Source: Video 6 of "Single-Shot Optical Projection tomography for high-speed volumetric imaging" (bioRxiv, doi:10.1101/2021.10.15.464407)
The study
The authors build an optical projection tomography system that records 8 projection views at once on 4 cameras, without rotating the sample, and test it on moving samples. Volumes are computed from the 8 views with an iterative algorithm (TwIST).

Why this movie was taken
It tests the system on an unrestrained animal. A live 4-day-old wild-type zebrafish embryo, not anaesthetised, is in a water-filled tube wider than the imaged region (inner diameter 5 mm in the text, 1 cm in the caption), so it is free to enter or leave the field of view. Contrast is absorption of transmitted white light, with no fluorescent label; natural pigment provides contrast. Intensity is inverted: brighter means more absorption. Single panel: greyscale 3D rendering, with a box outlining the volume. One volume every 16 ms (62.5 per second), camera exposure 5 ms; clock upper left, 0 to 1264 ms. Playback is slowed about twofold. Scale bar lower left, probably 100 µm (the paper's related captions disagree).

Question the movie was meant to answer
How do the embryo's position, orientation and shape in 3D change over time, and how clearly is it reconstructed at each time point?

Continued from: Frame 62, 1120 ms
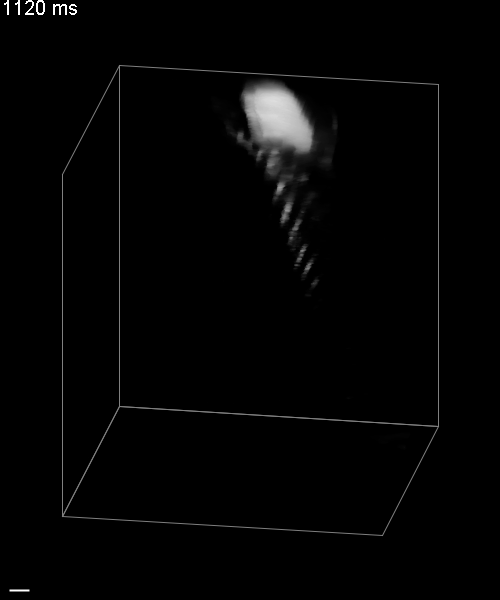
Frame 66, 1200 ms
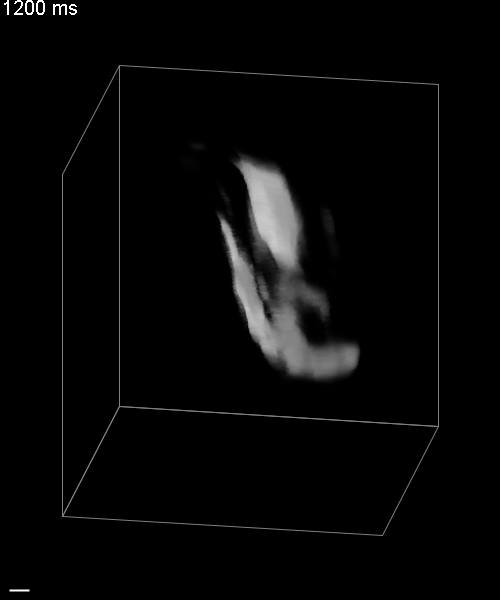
The larva briefly glides, then folds into a deep bend. At 1136 ms its melanophores sharpen, and a dense oval about 0.3 mm long (if the bar is 100 µm) lies between the dorsal and ventral pigment, probably abdomen with swim bladder. The 1120 ms mass was therefore more likely smeared abdomen than head. By 1168 ms the oval has moved only about 0.2 mm toward the boundary (6 mm/s), as in a slow glide.

At 1184 ms the pigment blurs, the trunk disappears from this view and a dense ball juts out sideways. Another rendering of the same volume (Supplemental Video 7) shows why: the body is folded into an inverted U, its bulky front limb turned down beside the descending trunk, well over 90° in total. The ball is the front of this C, probably head or smeared abdomen. Myotomes on one side have probably contracted nearly together, as in a C-start, though an energetic routine turn is possible.

By 1200 ms the band on the dorsal side still curves through roughly 80-90° into a blunt hook. The hook lies low, where a swung-around front would be, but a trunk curling behind the abdomen is not excluded. Blur may also fuse separate parts, so the gap inside the hook is not necessarily anatomical.

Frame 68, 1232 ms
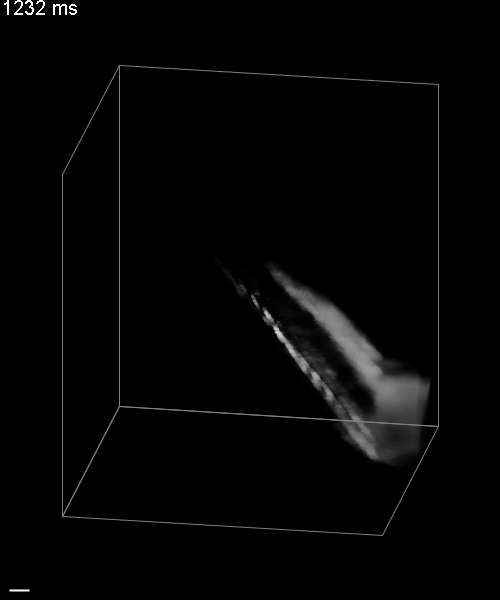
The larva straightens out of its deep bend and surges forward, abdomen leading and trunk trailing, its heading nearly reversed since the glide at 1168 ms. By 1216 ms the hook has opened into a nearly straight body, whose gut widens forward into the abdomen at the end opposite to where it lay before the bend. The junction of gut and abdomen then advances about 0.5 mm by 1232 ms (roughly 30 mm/s if the bar is 100 µm), while the projected axis turns less than 10°. Myotomes opposite the bend have probably contracted, pushing the tail against the water, as in the propulsive stroke after a C-start or routine turn; elastic recoil may help. The beat itself is not resolved.

The dorsal melanophores change from smooth lengthwise lines to separate beads and faint flank pigment returns, so the larva had probably slowed by the 1232 ms exposure. With the abdomen now where the hook lay, the front of the body was more likely hooked than the tail. The boundary cuts off the abdomen, leaving the head unseen. The short strand beside it at 1216 ms could be a pectoral fin or yolk-surface pigment.

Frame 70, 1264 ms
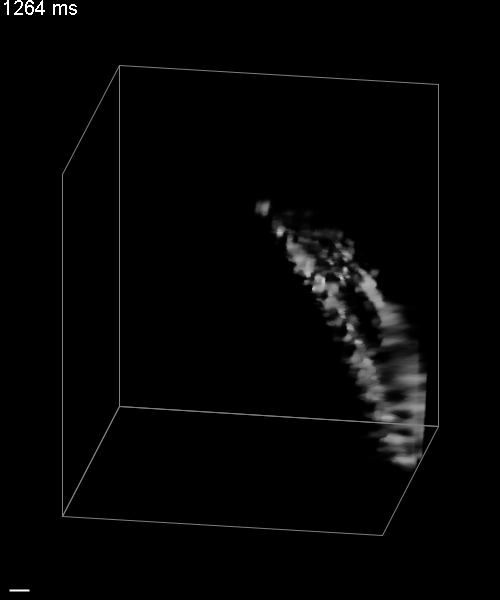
The larva's surge gives way to a sideways shift with a gentle bend, and its front probably stays beyond the volume as the recording ends. By 1248 ms the smooth gut band has faded and dorsal melanophores stand apart as blunt, crosswise patches, so motion along the axis has probably eased. By 1264 ms the middle trunk has moved roughly 0.2 mm across the axis (about 7 mm/s if the bar is 100 µm), more than the front, and the dorsal stripe curves by about 15°. One-sided myotome contraction, as in a weaker tail beat, or recoil could produce this; roll probably adds to it, since flank melanophores now fill the tapering rear between dorsal and ventral pigment.

The distinct abdomen is gone, probably cut off by the boundary. Rungs there lie about 100 µm apart but are not perpendicular to the curved trunk and merge with edge streaks, which weakens my segmental guess. The final tail and head postures remain unknown.

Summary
The larva swims by contracting myotomes on one side at a time against a stiff notochord; water drag then damps the motion. It alternated fast turns with glides. It drifted and yawed slowly until about 144 ms, then turned by roughly 55° between 176 and 240 ms, mostly in depth, and glided nearly straight from 304 to 368 ms. A second manoeuvre (384-480 ms) arched the body, changed its projected heading by about 115° and carried it forward, head first. A weak bend then relaxed into a glide lasting to 672 ms. From 704 ms it swung its front half round in one direction, was folded by about 80° at 768 ms, and by 784 ms had reversed head and tail. Weaker bends at 848 and 896 ms led into a rolling, yawing glide to 1104 ms. After a stroke at 1120 ms, it folded into a C at 1184 ms, surged forward with its heading nearly reversed by 1232 ms and ended gently curved at 1264 ms. Muscle, neurons and most tail beats were not visible, so their roles are inferred from posture and from what is known of larval swimming.

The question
The movie answers it partly. Position and projected axis of the visible trunk are clear during slow motion, when separate melanophores resolve: 0, 304-368, 480, 672 and 960 ms. At 800 ms the axis is also clear, although some pigment may be smeared. Shape is readable for bends at 224, 736, 896 and 1264 ms, and coarsely at 1200 ms. During fast motion the reconstruction blurs (176, 400, 784 ms) or breaks up (192, 432 ms). At 30 mm/s, tissue would move about 150 µm in one exposure. The single viewpoint hides the strongest bends: the arch at 416-432 ms, the fold at 768 ms and the C at 1184 ms are seen only in other renderings of the same volumes (Supplemental Videos 7-9), so the volumes hold more of the posture than this view shows. Projected speeds are therefore minimum values; between 720 and 736 ms most of the front's motion was in depth. The head and tail are mostly missing, ten of the 80 time points are absent from this file, and 16 ms intervals miss most of each beat.

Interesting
1. The larva nearly reversed its heading three times (384-464, 704-784 and 1184-1216 ms), each within 32-80 ms and with a strong body bend. In other work, a startled larva's C-bend can change its bearing by roughly 180° and is followed by a counter-bend [PMC3281131]. Mauthner-type escapes or large routine turns could both explain this. I am fairly confident of the reversals, but not of the circuit. Faster, shorter exposures over a wider field, with and without Mauthner ablation, would test both.

2. Fast manoeuvres began near 176, 384, 704 and 1184 ms, with a stroke at 1120 ms. Intervals between manoeuvres of only 0.2-0.5 s may reflect arousal, perhaps from bright light or touching the tube. The repeated onsets are fairly secure; the cause is a guess. Recording many larvae under infrared and white light, with the walls in view, would test it.

3. The larva seems to roll while gliding, as its flank pigment opens into view (to 672 and 960 ms). This could be passive instability or slow vestibular and fin correction. I am moderately confident of roll, but not its cause. Measuring roll in the 3D volumes relative to gravity, with otolith-deficient or finless larvae, would separate these.

